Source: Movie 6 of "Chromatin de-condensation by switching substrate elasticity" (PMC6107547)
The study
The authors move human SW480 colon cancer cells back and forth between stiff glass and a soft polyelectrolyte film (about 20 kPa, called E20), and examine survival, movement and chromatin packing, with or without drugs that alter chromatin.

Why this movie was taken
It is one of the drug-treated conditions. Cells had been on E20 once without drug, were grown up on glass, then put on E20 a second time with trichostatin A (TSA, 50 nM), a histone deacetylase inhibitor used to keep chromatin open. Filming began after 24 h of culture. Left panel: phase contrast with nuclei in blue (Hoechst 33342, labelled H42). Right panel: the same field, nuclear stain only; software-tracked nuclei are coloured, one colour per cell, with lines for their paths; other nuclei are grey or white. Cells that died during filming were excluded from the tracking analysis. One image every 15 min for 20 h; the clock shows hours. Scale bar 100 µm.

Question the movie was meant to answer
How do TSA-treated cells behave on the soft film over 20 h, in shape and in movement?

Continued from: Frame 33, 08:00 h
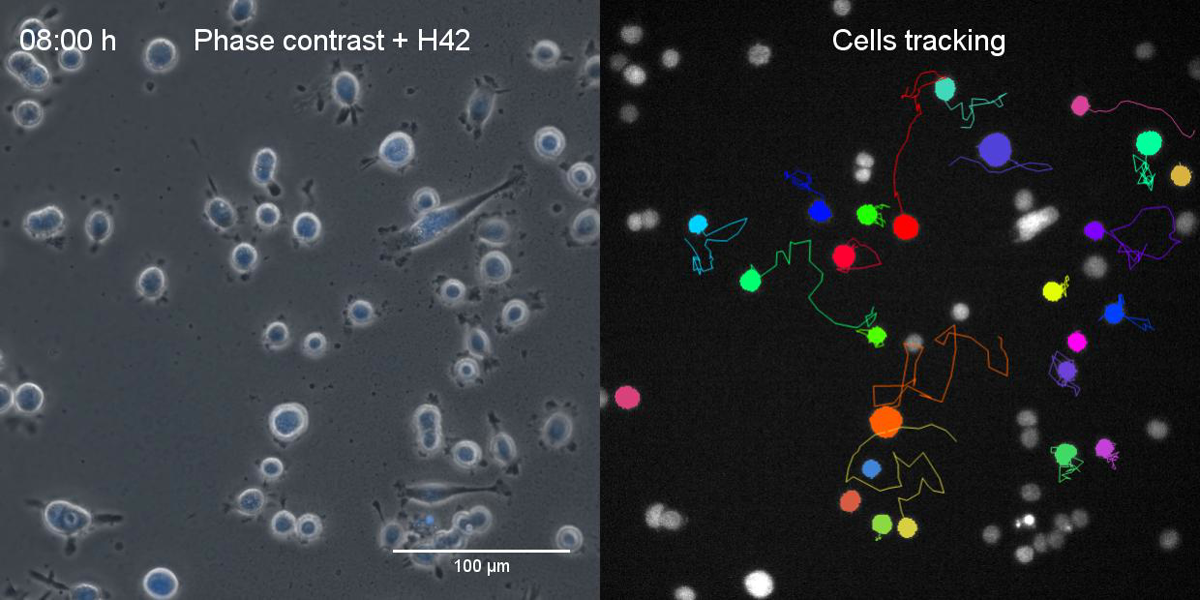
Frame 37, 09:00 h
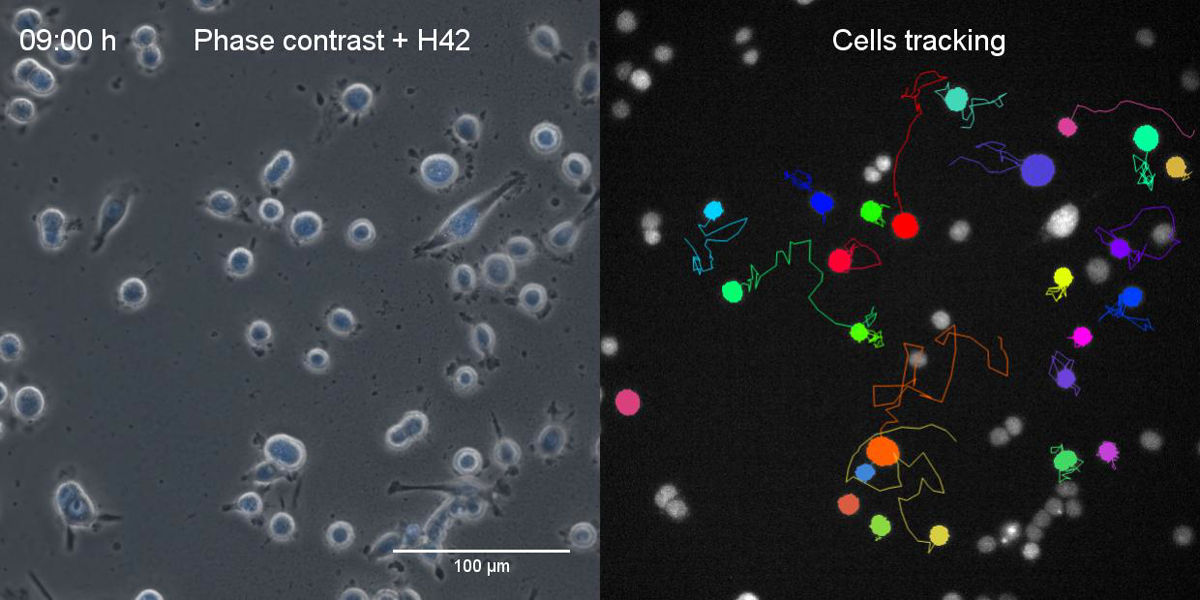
A cell divides on the soft film. The rounded upper-left cell with condensed chromatin shows two parallel, compact chromosome masses by 08:15 h, with the body already pinched into two daughters. Chromosome segregation and cleavage therefore finish within one 15-min interval, and the daughters stay in contact as their nuclei broaden by 09:00 h. TSA at this dose permits at least some mitoses.

The large right-hand spindle meanwhile overextends and recoils. It reaches roughly 95–100 µm by 08:30 h as its leading end advances and its nucleus follows by about 9 µm. That end then draws back while the old rear holds, and the nucleus moves about 22 µm toward the rear within 30 min. It also shortens, broadens and loses its notch, so the deformation was reversible, as expected if leading adhesions failed and axial tension or squeezing dropped. The rounder Hoechst shape does not report chromatin opening.

The left-hand cell that had rounded is a tapered spindle again by 08:45 h. Round cells still travel well: the small one beside the large spindle leaves it, covering about 40 µm (0.7 µm/min), and the large upper cell advances about 28 µm. A lower pair separates, whereas the right-hand doublet pivots intact.

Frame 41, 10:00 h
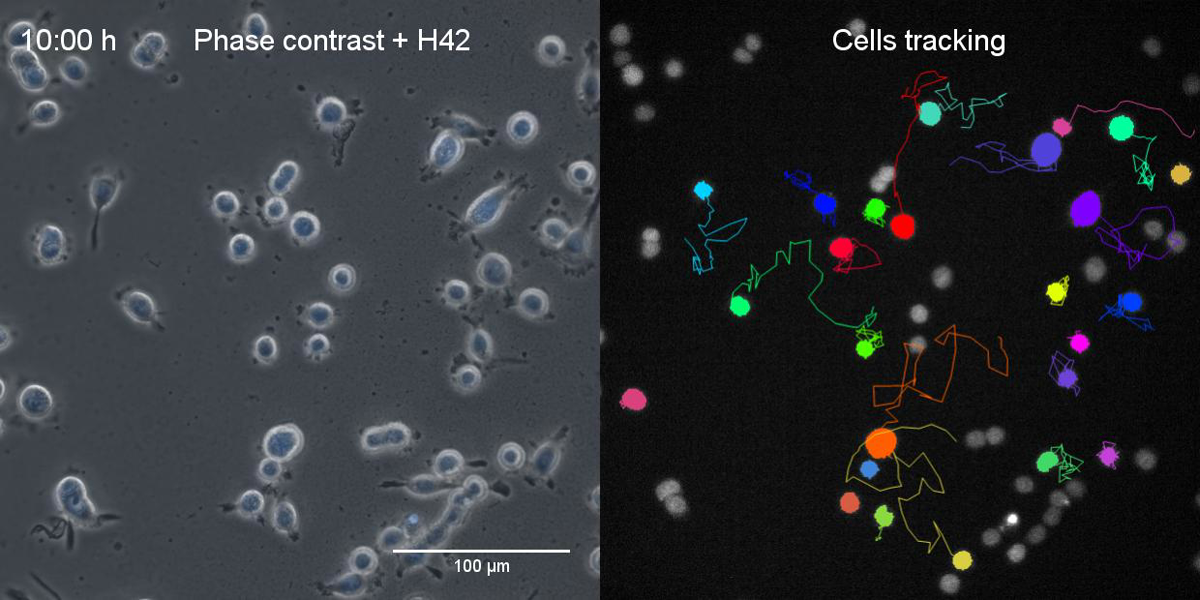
The large right-hand spindle completes its recoil without rounding up, so losing one end does not necessarily abolish polarity. Its nucleus moves another 17 µm or so toward the old rear by 09:30 h, then nearly stops, while the cell settles into a shorter taper of about 60 µm. The remaining rear attachments probably arrest it and keep some axial tension. A small neighbour meets it by 09:30 h, then leaves by about 22 µm. The track switches between these two cells, so its jump is not migration.

The left-hand spindle shows the opposite outcome: its nucleus advances about 13 µm while the tail tip stays put and the rear draws into a thin strand, again consistent with a stuck tail. The round cell below it also becomes a spindle.

The large upper cell turns toward a small spindle and reaches it, its nucleus becoming oval. A compact central cell travels about 28 µm while staying round, and the lower doublet pivots intact. The two daughters of the recent division also stay pressed together as their nuclei regain a round interphase shape, so a lasting doublet can begin as sisters.

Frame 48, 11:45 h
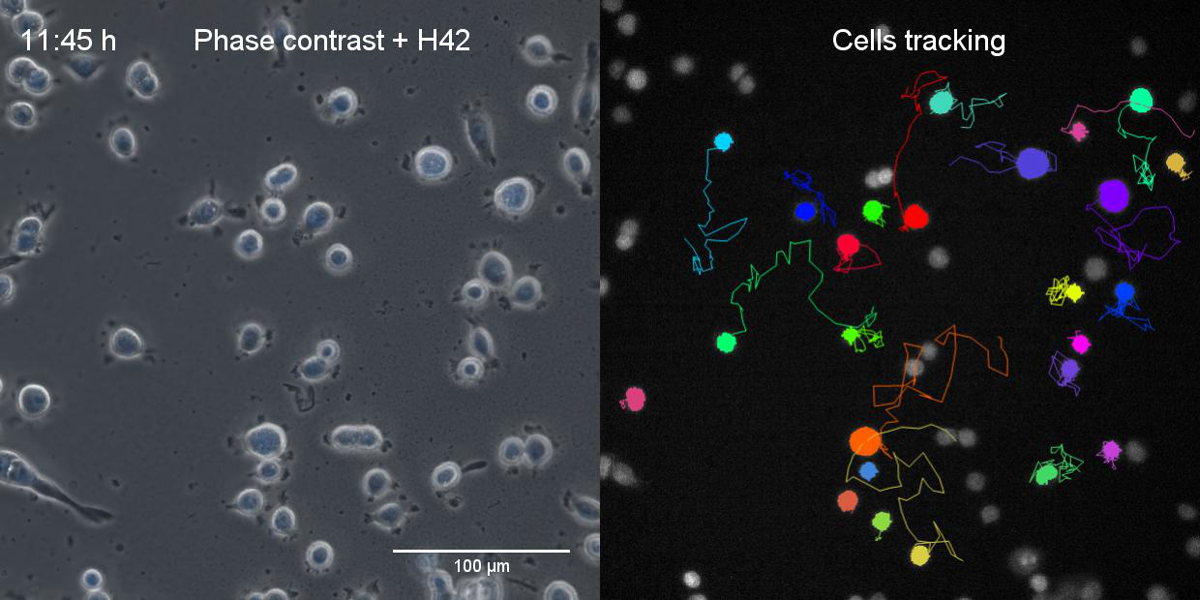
The remaining long spindles resolve their front-rear imbalance again, and most end up round. The left-hand cell advances about 23 µm while its tail tip stays fixed, paying the strand out to roughly 55 µm by 11:15 h. Within the next 15 min the tail vanishes, the cell rounds and its nucleus shifts about 7 µm, consistent with tail release under tension. The large right-hand cell had only paused in its taper: it shortens from 10:30 h and is round by 11:45 h, its nucleus rounding too, so losing one end merely delayed loss of polarity.

Spindles still form elsewhere. The lower-left doublet stretches out and moves about 30 µm toward the field edge, trailing a long forked rear, and a small cell left of the central group extends several processes.

Contacts stay brief: the large upper cell's nucleus rounds by 10:15 h before it parts from the small spindle, and a round cell touches the compact central one, then leaves. A curled dark strand drifts freely, probably detached cell or film material.

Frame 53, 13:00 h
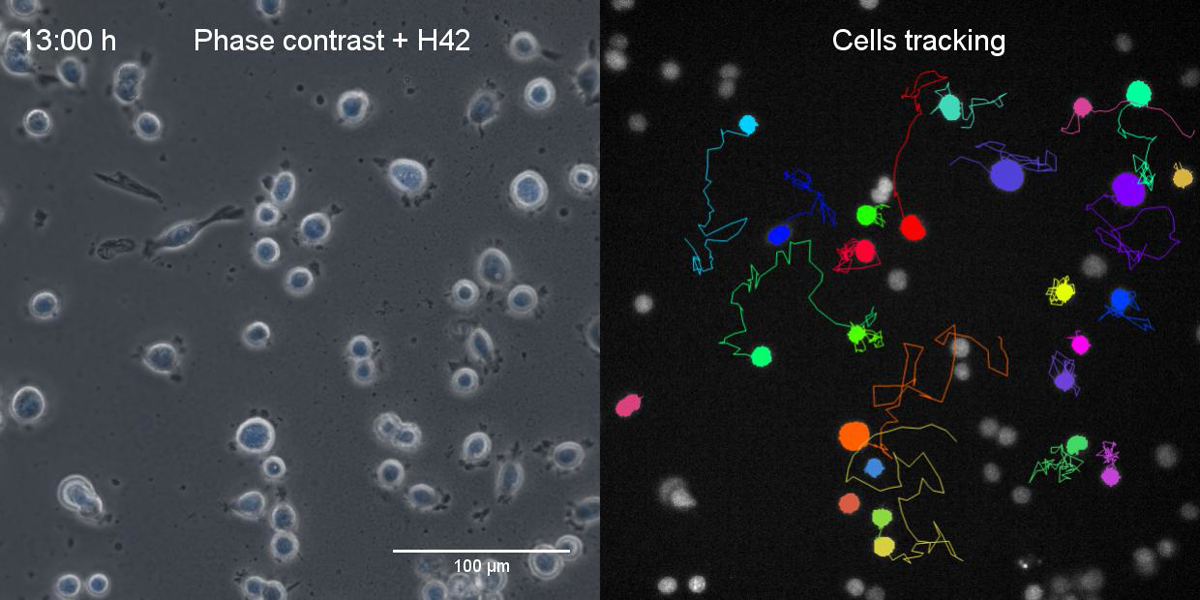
The cells again lose grip at either end, and this time a front fails under one of the longest spindles. The lower-left doublet holds its stretched form until 12:30 h, then its nuclei shift about 25 µm toward the old rear in 30 min as it rounds, consistent with leading adhesions failing while the tail holds. As it rounds, one of its two bodies begins to ride over or into the other and the nuclei overlap. The small cell left of the central group does the reverse: it resolves its several processes into a spindle of nearly 60 µm, its nucleus advancing about 19 µm from a forked tail and becoming oval along that axis.

Pair bonds also vary. One pair below the central group pivots by more than 90° while travelling together, whereas a lower-right pair separates to about 34 µm.

The intensely Hoechst-stained granular remnant of a dead cell, carried with the lower cluster since early in the film, sits at the cluster's edge; its granules come apart at 12:30 h and dwindle by 13:00 h, so this is late disintegration, not a new death. Free strands drift past, so passive flow may add slightly to some loosely held cells' movement.

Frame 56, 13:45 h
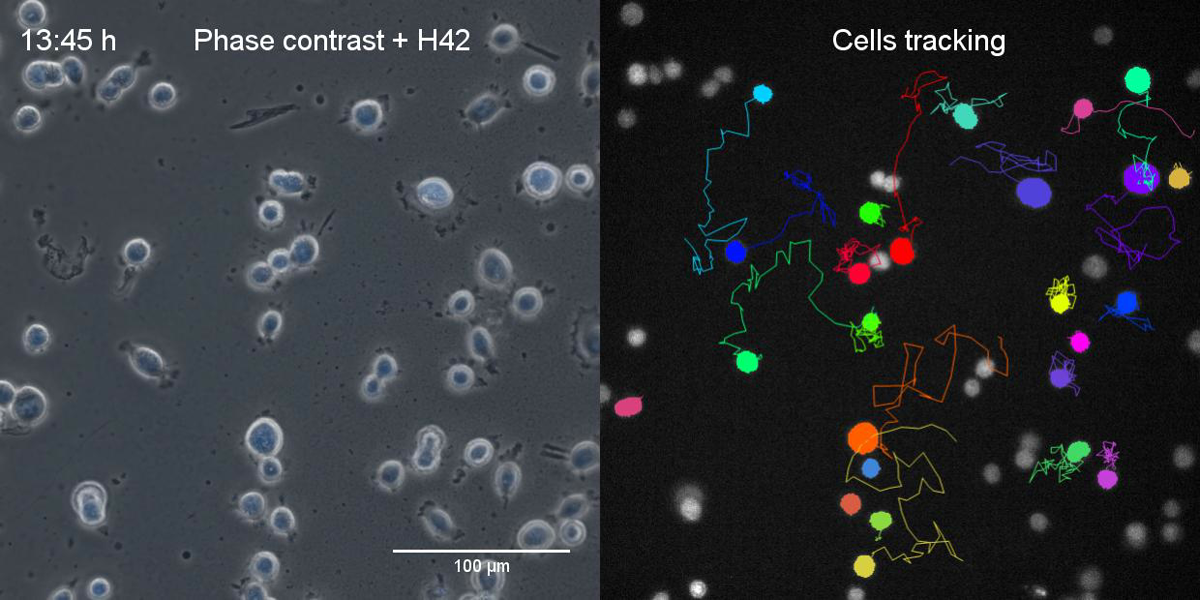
Tail release again ends a long polarised run, this time in the spindle left of the central group. Its nucleus creeps about 12 µm from the stuck tail by 13:30 h, then jumps 15 µm in the next 15 min as the tail vanishes and the cell and nucleus round up, consistent with recoil of a tensed cell after rear adhesions fail.

At the right edge, two rounded cells move away from pairs of thin, straight strands, probably retraction fibres that can stay stuck without stopping the body. The large upper cell loses its oval shape and travels about 17 µm, mostly before 13:15 h, then nearly stops, ringed by fine dark projections.

The lower-left doublet, now detached from its tail, is a single disc with concentric bright rims and superimposed nuclei at 13:15–13:30 h, then shows two bodies again at 13:45 h. One cell has probably climbed onto the other; engulfment cannot be told from this view.

Contacts also rearrange: three central cells that were apart converge and line up as a chain by 13:45 h, though nuclear brightness suggests a track switch between two of them. The doublet above pivots to lie crosswise, whereas a lower pair separates as one partner moves about 15 µm. Joining and parting continue without a sheet.

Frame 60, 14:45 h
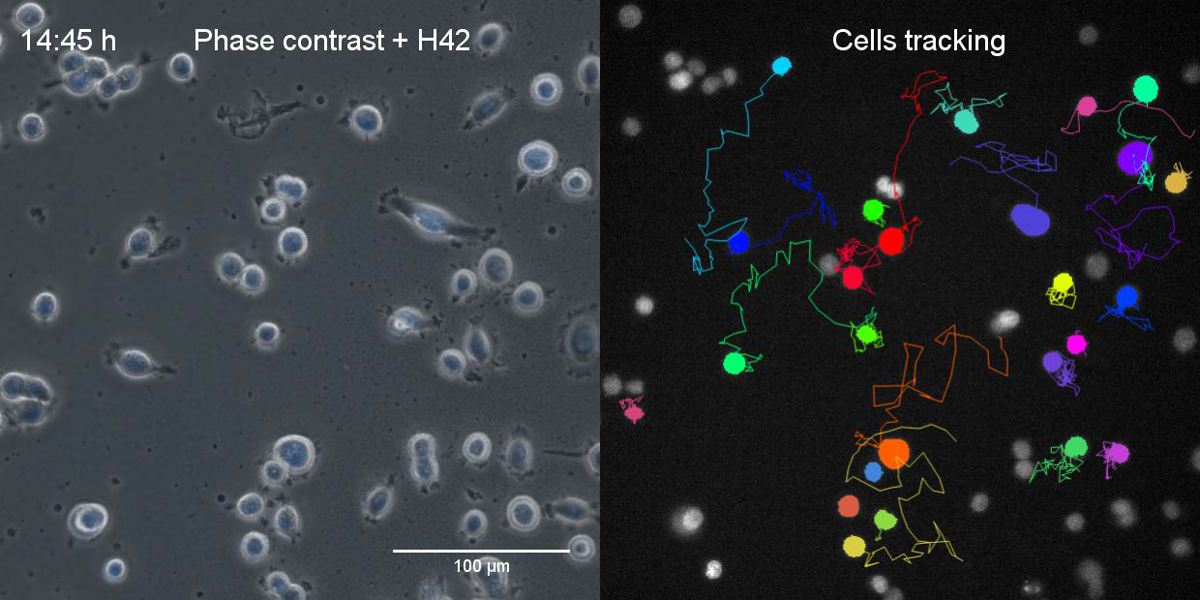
A second cell divides, so proliferation continues slowly under TSA. The large round cell at the left edge shows its Hoechst signal gathered into a straight band across the body at 14:15 h, a metaphase plate, and by 14:30 h it has become two daughters, one on either side of the band's plane. They stay in a tight group with a neighbour.

The large upper cell breaks symmetry and polarises again, so its earlier stop was a pause rather than lost motility. It is still oval at 14:00 h, but by 14:15 h it is a spindle and its nucleus has shifted about 12 µm. The cell then extends two frayed ends to nearly 70 µm, and its nucleus elongates along the same axis, as expected if both ends grip and axial tension or squeezing rises.

Contacts keep rearranging. The central chain comes apart by 14:15 h, leaving a pair and a single cell, while the sister pair born at 08:15 h joins a compact upper-left group. Another pair travels roughly 30 µm until its nuclei overlap, and the lower-left doublet's nuclei superimpose again; in both, one cell has probably climbed onto the other, and cell-in-cell entry cannot be judged from this view.

The loose curled strand drifts over 100 µm as nearby cells largely hold position, so they are attached rather than simply carried by flow.

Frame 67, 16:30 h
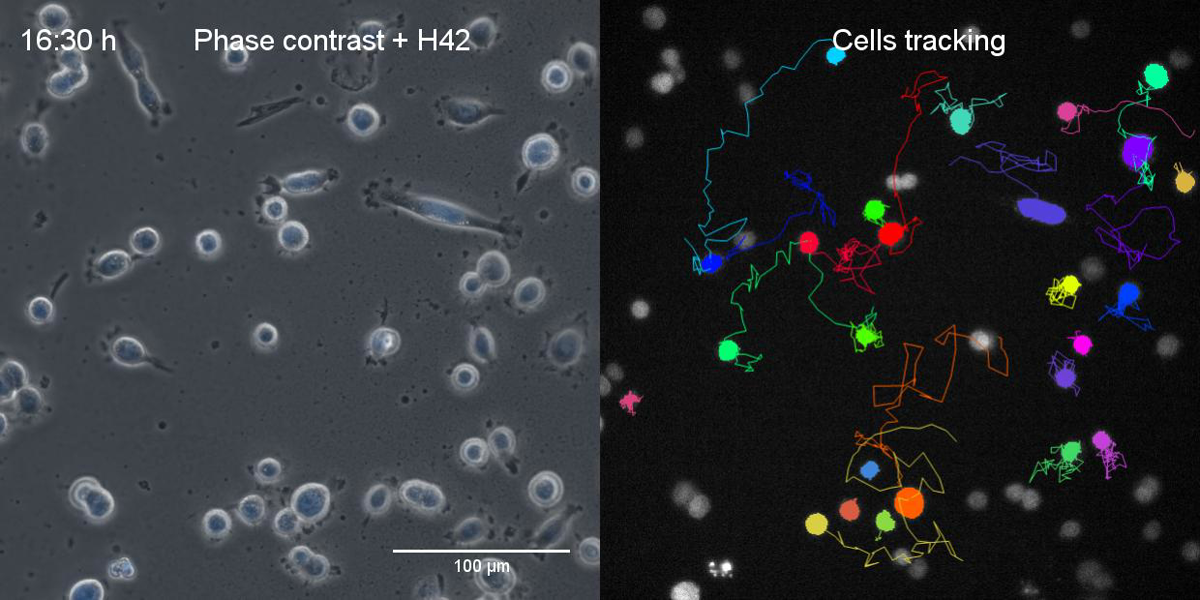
The large upper spindle now grips the film hard enough to overstretch before one end yields. It reaches about 115 µm by 16:00 h, the longest cell noted so far, then its right-hand end draws in, shortening it to about 90 µm by 16:30 h. Its nucleus shifts roughly 8 µm toward the holding end but stays strongly elongated, so considerable axial tension or squeezing probably remains. The sister pair born at 08:15 h leaves the upper-left group and stretches into a shared spindle of nearly 60 µm, its two nuclei drawn from about 11 to 20 µm apart, so the cells stay joined end to end even when both spread.

Travel without spreading continues: the large lower cell slides about 29 µm past its small neighbour, and two round central cells separate while heading the same way, the leader meeting a third cell. The central overlapping nuclei partly separate around 15:30 h, then overlap again, whereas the lower-left doublet's two bodies come to lie side by side from about 15:45 h.

A round lower-left cell with an intensely Hoechst-stained nucleus becomes blebbed or granular by 16:00 h, and its nucleus breaks into bright granules by 16:15 h. That sequence strongly suggests apoptosis, though no death marker confirms it or links it to TSA.

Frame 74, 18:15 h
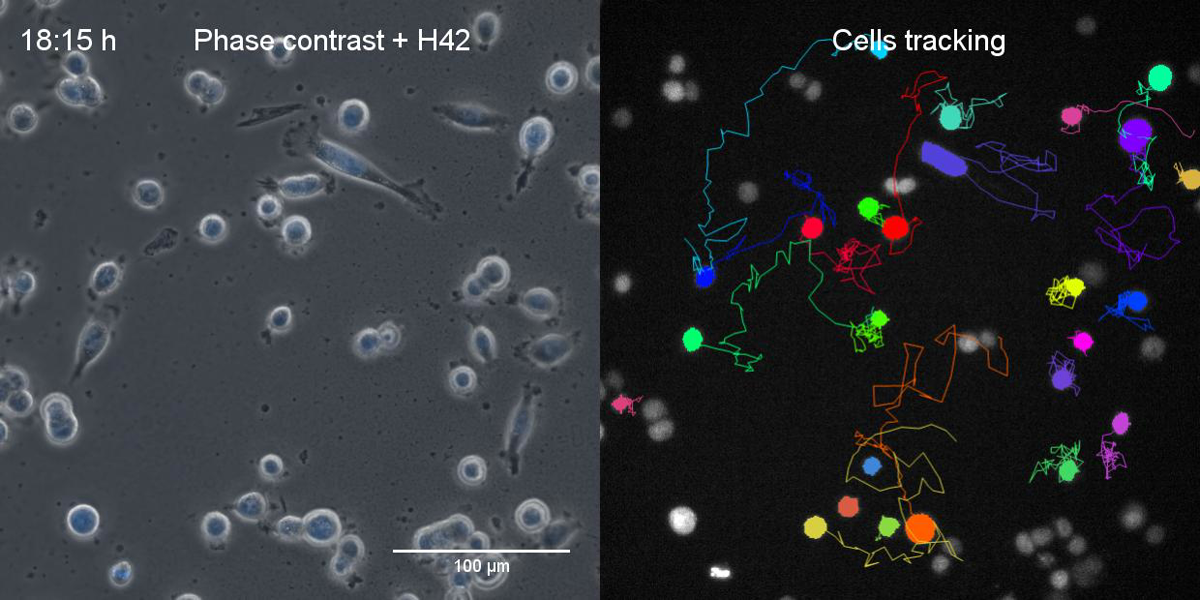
The large upper spindle now turns its front–rear tug-of-war into sustained migration: its rear yields repeatedly while the front keeps advancing. Its nucleus travels about 63 µm (mean 0.6 µm/min), fastest early as the rear draws in between 16:45 and 17:00 h, yet the cell stays 80–100 µm long and its nucleus remains elongated. So long polarised cells can travel without rounding when rear release roughly matches frontal advance, probably through coordinated adhesion turnover and actomyosin pull.

Polarity is also renewed elsewhere. A lower-right cell becomes a spindle of about 50 µm, and a left-hand tailed cell reorients and lengthens. A rounded lower-left doublet travels about 49 µm as a unit, drawing out a thin tail that is still stretched at 18:00 h and gone by 18:15 h, as with earlier retraction fibres. The stretched sister pair collapses into a round doublet by 17:15 h, still together.

The overlapping nuclei lie side by side from 16:45 h, favouring cells that had stacked over lasting cell-in-cell entry. The fragmented nucleus shrinks to a compact remnant, supporting death.

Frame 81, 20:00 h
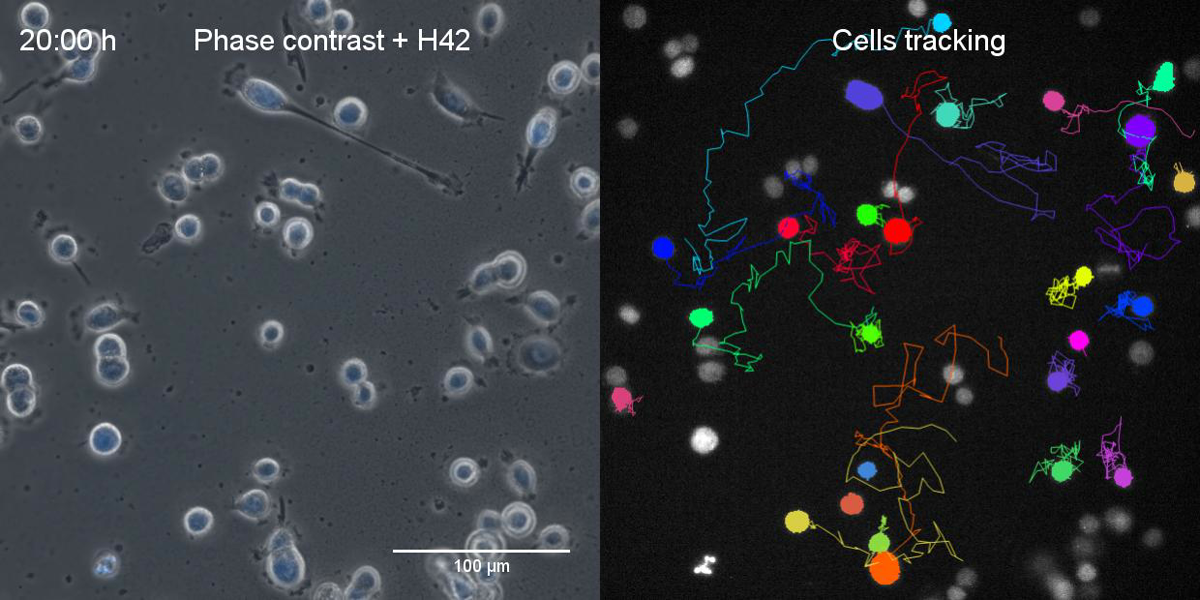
The large upper spindle ends the film still migrating, now with its rear held, whereas other spindles collapse. Its nucleus advances about 58 µm (0.55 µm/min) while the tail draws into a thin strand and the cell stretches from about 90 to 140 µm. So rear release no longer matches frontal advance. The nucleus becomes shorter and more oval, probably because squeezing or tension falls as it enters the wider front.

The left-hand and lower-right spindles round up between 18:45 and 19:00 h, as expected when adhesions fail. Nearby, a right-hand cell flattens without a clear axis, so E20 supports unpolarised spreading too.

Another cell is in mitosis. The larger, rounded member of a right-hand pair has diffuse chromatin until 19:15 h, clumped at 19:30 h, and then a straight Hoechst plate about 11 µm long at 19:45 and 20:00 h: chromosomes aligned at metaphase, not yet separated when filming stops.

Rounded cells remain mobile: one doublet travels about 45 µm to the left-hand cell, the sister pair born at 08:15 h moves similarly to join a single cell, and no sheet forms.

Over 20 h, these TSA-treated cells are mostly rounded but motile, with reversible polarity, occasional divisions and few deaths. TSA's contribution needs the untreated comparison.

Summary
These SW480 cells move on E20 by repeatedly gaining and losing grip. Adhesions were not imaged, but the behaviour fits actomyosin pulling on weak attachments; in HeLa cells, partial loss of adhesion itself triggers actomyosin-driven rounding with retraction fibres (PMC10165398). At 00:00 h most cells are round. From 00:45 h, cells switch between rounded and spindle forms, often within 15 min. The typical nucleus moves about 0.25 µm/min between frames, with bursts of 0.5–1 µm/min, many in rounded cells. From 03:30–05:00 h, several cells pull away from stuck tails.

Later, either end can fail first. A tail lets go at 11:30 h and again at 13:45 h, rounding the cell, whereas a leading end gives way at 08:30–09:30 h and another at 12:30–13:00 h. The large upper cell, long rounded, polarises at 14:15 h, reaches about 115 µm, and migrates with its rear yielding at 16:30–18:15 h; by 20:00 h it trails a held tail at about 140 µm. Most contacts form and break without producing a sheet.

Some cells also proliferate and a few die. Cells divide at 08:15 h and 14:30 h, and a third holds a metaphase plate at 19:45–20:00 h. Fragmenting nuclei appear at 00:15 h, in the lower cluster from about 01:30 h, and at 16:15 h.

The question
TSA-treated cells on E20 stay mostly rounded, with a changing minority of spindles and occasional flattened cells; shape is reversible. They stay motile for 20 h, but unequally: some nuclei jitter near their starting points while others cover more than 100 µm, often turning. Rounded cells and spindles both travel, and most cells survive.

The movie answers the descriptive question clearly for shape and partly for movement, because some tracks switch cells, some cells are untracked and slight flow is possible. The 00:00, 08:00, 13:00 and 20:00 h frames show this best. It cannot show what TSA caused: it includes no untreated comparison, and Hoechst does not measure chromatin opening here. In the paper's movie of a first, drug-free E20 exposure, nuclei are almost motionless (median net shift about 0.1 µm in 4 h, against about 11 µm here), but most cells there are reported necrotic and this is a second exposure, so drug and history are not separated.

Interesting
1. Nuclei elongate or notch in stretched cells and round up after recoil (07:45, 09:00 and 11:45 h). In fibrosarcoma cells TSA softens nuclei, yet they change shape less and more slowly in confinement (PMC6627020), so TSA could either ease or damp this deformation. I am sure of the shape change, unsure of TSA's role. Test: measure nuclear strain with and without TSA, alongside acetyl-histone staining and actomyosin inhibition.

2. Cells can divide on E20 with TSA present, but only two completed divisions and one metaphase were found in 20 h among dozens of cells. Low proliferation could reflect TSA, the soft film or Hoechst illumination. Confidence in the three events is high; the total is a minimum, because crowded or edge cells and 15-min sampling can hide others. Test: FUCCI reporters, EdU and phospho-histone H3, with untreated and low-light controls.

3. Some doublets pivot and travel intact for hours while many contacts are brief. At least one is a sister pair: the daughters born at 08:15 h remain together to 20:00 h, even when stretched into a shared spindle. Other doublets were present at the start, so their origin is unknown, and two pairs temporarily stack with superimposed nuclei. Residual division bridges or cadherin bonds could hold them; that is a guess. Test: membrane, midbody and E-cadherin labelling, lineage tracking and calcium chelation.

